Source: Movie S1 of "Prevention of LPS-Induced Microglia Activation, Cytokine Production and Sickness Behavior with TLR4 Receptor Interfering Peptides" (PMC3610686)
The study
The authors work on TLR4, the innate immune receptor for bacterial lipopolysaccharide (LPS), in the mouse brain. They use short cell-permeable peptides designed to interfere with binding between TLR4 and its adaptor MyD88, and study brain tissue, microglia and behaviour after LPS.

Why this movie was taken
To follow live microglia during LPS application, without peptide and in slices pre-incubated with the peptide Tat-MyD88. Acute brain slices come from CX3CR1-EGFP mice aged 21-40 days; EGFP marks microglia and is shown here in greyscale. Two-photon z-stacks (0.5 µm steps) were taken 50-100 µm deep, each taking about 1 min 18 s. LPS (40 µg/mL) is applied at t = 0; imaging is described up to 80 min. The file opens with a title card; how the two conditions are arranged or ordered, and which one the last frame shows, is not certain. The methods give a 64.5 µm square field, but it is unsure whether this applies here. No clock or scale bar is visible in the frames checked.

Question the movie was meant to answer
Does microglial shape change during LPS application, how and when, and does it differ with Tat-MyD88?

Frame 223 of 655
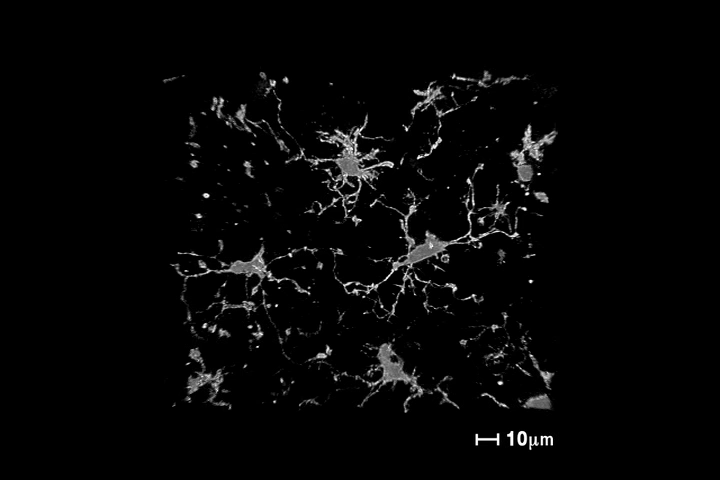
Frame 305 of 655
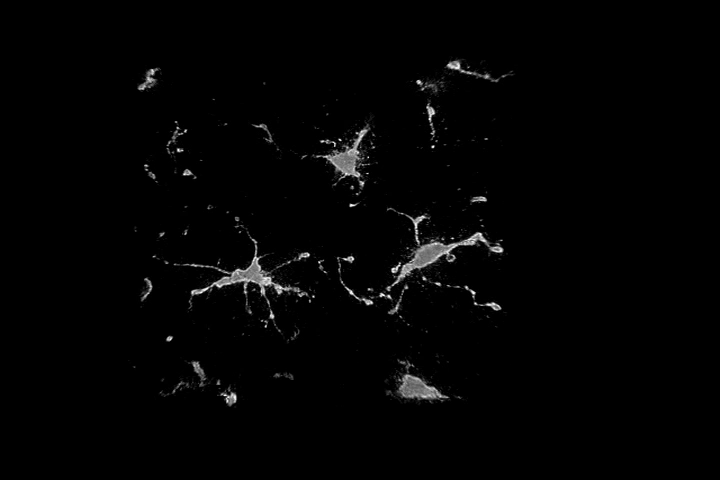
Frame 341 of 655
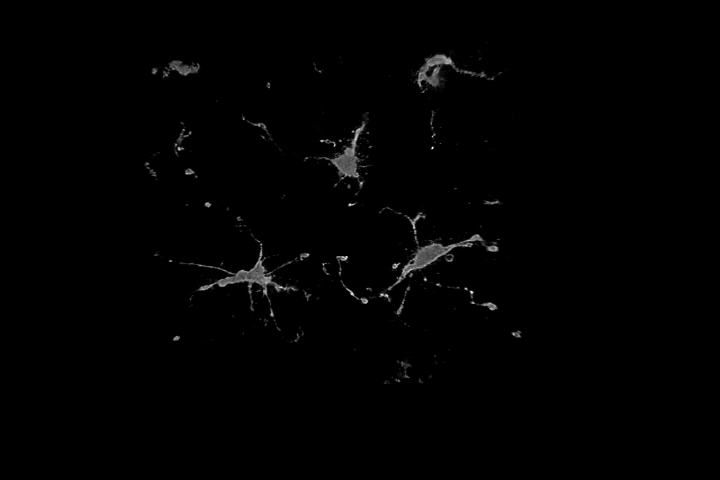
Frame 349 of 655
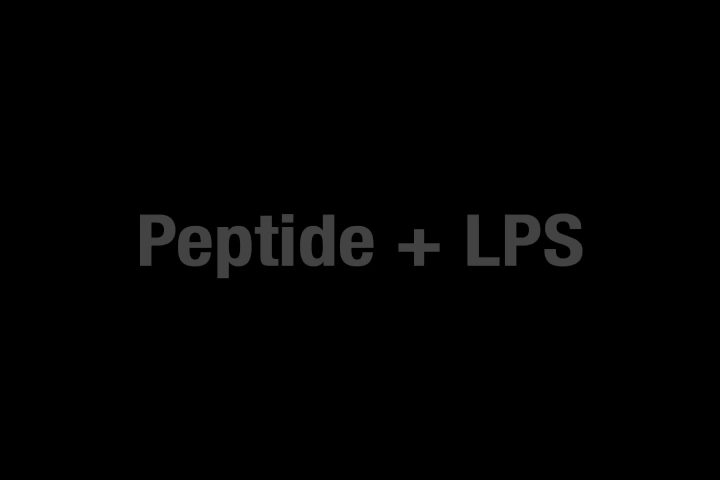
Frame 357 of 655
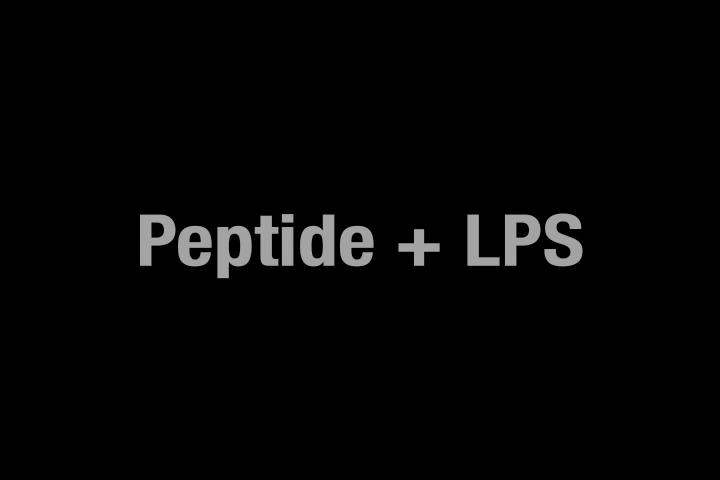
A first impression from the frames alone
Pruned microglia stop moving almost completely, instead of continuing to survey with smaller arbors. Seen: from frame 299 to 341 the same beads, bulbs, forks and ring stay in place on all three cells. Earlier, frames 223-280, branches visibly rearranged, and in the peptide slice branches rearrange to the end. Known: surveillance normally continues even when an arbor is stable in size, and it depends on actin turnover and THIK-1 potassium current. Inference: pruning and arrest could be two separable responses, with LPS or its downstream signals switching off motility as well as reducing branches. Dying cells, light damage or more closely spaced images could look the same.

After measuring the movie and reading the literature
LPS-pruned microglia keep a nearly still skeleton
In one brain slice given bacterial LPS, three of three tracked microglia that had lost most branches kept the same beads, forks and bulbs through the last six images, apart from slow shrinkage, but the tests that would show whether LPS switched movement off or the cells were failing were not done.

The claim needs recorded times, a vehicle slice, a viability dye and a final challenge such as ATP. None exists in this movie, so whether LPS switches motility off cannot be decided. What can be checked is the stillness itself.

Healthy microglia constantly extend and withdraw branches. In the LPS slice, the last six images (each held about eight frames) show three pruned cells with the same beads, forks and bulbs. These are separate acquisitions, since edges, brightness and the lower cell change. Spots were re-found five images later in 13/14, 19/20 and 20/20 cases in the upper, left and central cells. Earlier windows in the same cells gave 221/536, and the peptide slice 415/720. Tracking backward gave 50/54, so little new had grown. Thick structures were not more stable earlier (200/507), which weakens the idea that only stable trunks were left.

Several results limit this. Matching at wrong places also scores higher late (11/40 against 4-7/40). There is one late window. Single late steps are no stiller than two earlier pairs, so image spacing is probably uneven. One peptide cell was nearly as stable (15-17/20 in seven of nine windows), and another had equally low area turnover. The LPS cells are also not frozen: one tip crept about 4 µm toward its soma, and bulbs shrank. A large jump hides the onset.

Fig. 3A helps with time. Its 40 and 80 min panels show the same skeleton, and by eye they lie near the start and end of the quiet images. If the labels are right, it lasted tens of minutes.

The best reading is a low-motility end stage of the retraction the paper reports. Damaged or ageing slice cells remain a serious rival: beads and bulbs fit, and slice microglia can slow within hours, though the authors report no damage. Branch loss is sensitive to the active peptides, but that says nothing direct about arrest.

The paper reports persistent amoeboid shape and plots branch number; motility is not discussed in the passages read. Slower process movement after LPS is known from work summarised in PMC7982483 and PMC4634193, with other studies finding no change or an increase. What remains new is narrow: three pruned cells in one bath-LPS slice that keep a nearly still, slowly shrinking skeleton. I score it as a new case of a known kind.

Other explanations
1. Damaged, dying or ageing slice cells (about 30% as main cause). For: beads, terminal bulbs, hollow ring, slow shrinkage; PMC12782555 reports microglial activity declining 3-4 h after slicing, and slice age is unknown here. Against: authors state <25 mW and no evidence of damage; scrambled peptide + LPS also has few branches while both active peptides preserve them, so pruning is peptide-sensitive, though this does not test arrest or viability; the peptide slice keeps rearranging to the end.
2. More closely spaced late images (about 10% as whole explanation). For: 269-277 is just as still. Against: by eye the Fig. 3A 40 min panel lies just before frame 299 (lacks the bar at right) and the 80 min panel resembles 325-341 (thin detached lower process), placing the six images roughly across 40-80 min. No panel was matched pixel by pixel.
3. Only stable trunks survive pruning, so stillness is selection. Tested: thick spots were no more stable than others earlier (200/507 against 221/536). Weakened, not excluded, because "thick" includes somata edges and bushy clumps, and spots were not traced from early to late.
4. Fine filopodia still surveying below display threshold or resolution: not testable; does not conflict with still large processes. A short fringe remains around somata.
5. Repeated images: rejected.
6. Depth shift or clipping: real for the lower cell and flat-topped beads, but would lower similarity, not raise it.

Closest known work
NEAREST OPENED: PMC7982483 (review, opened): summarises Pozner et al. (PMC4424843, search entry only), where LPS raised microglial calcium events about 8-fold and cells with raised calcium extended and retracted processes more slowly. Also summarises Gyoneva 2014: LPS suppressed process extension to injury in slices, linked to A2A receptors. PMC4634193 (opened): says basal motility fell 2 h after LPS injection in acute slices (Madore 2013), was unchanged two days after a low dose in vivo (Kondo 2011), and rose at higher doses (Gyoneva 2014). Same: LPS, early time or slices, reduced process movement. Differs: in these summaries LPS is not described as bath-applied with the same already-pruned cells followed. I did not read those originals.
PMC7096448 (opened): retraction, rounding and reduced motility together under mTOR block without glucose.
PMC6220592 (opened): LPS-activated microglia in vivo still contact different spines at 52 and 83 min.
PMC12782555 (opened): reactive microglia in prion slices stay mobile; slice activity declines after 3-4 h.
PMC10217139, PMC7488138 (opened): LPS in vivo over days; TLR5 migration; not the same.
LEFT AS NEW: only the description that three pruned cells in one bath-LPS slice kept a near-still skeleton with slow retraction.

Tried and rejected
Whole-frame mask overlap falls late as the display dims; replaced by loose-threshold turnover, then correlation tracking. Two tracking runs returned no output and are not used. Run in the check: per-cell counts, reverse tracking, thick-only spots and a wrong-location floor. Repeated images rejected. The round stalked body at left (329-335) appears in one image at an enlarged field edge and is not taken as a moving process. Figures are not in the sandbox, so Fig. 3A was compared by eye. Ten searches (titles and abstracts only) returned no title or opening describing arrest of already-pruned microglia under bath LPS.

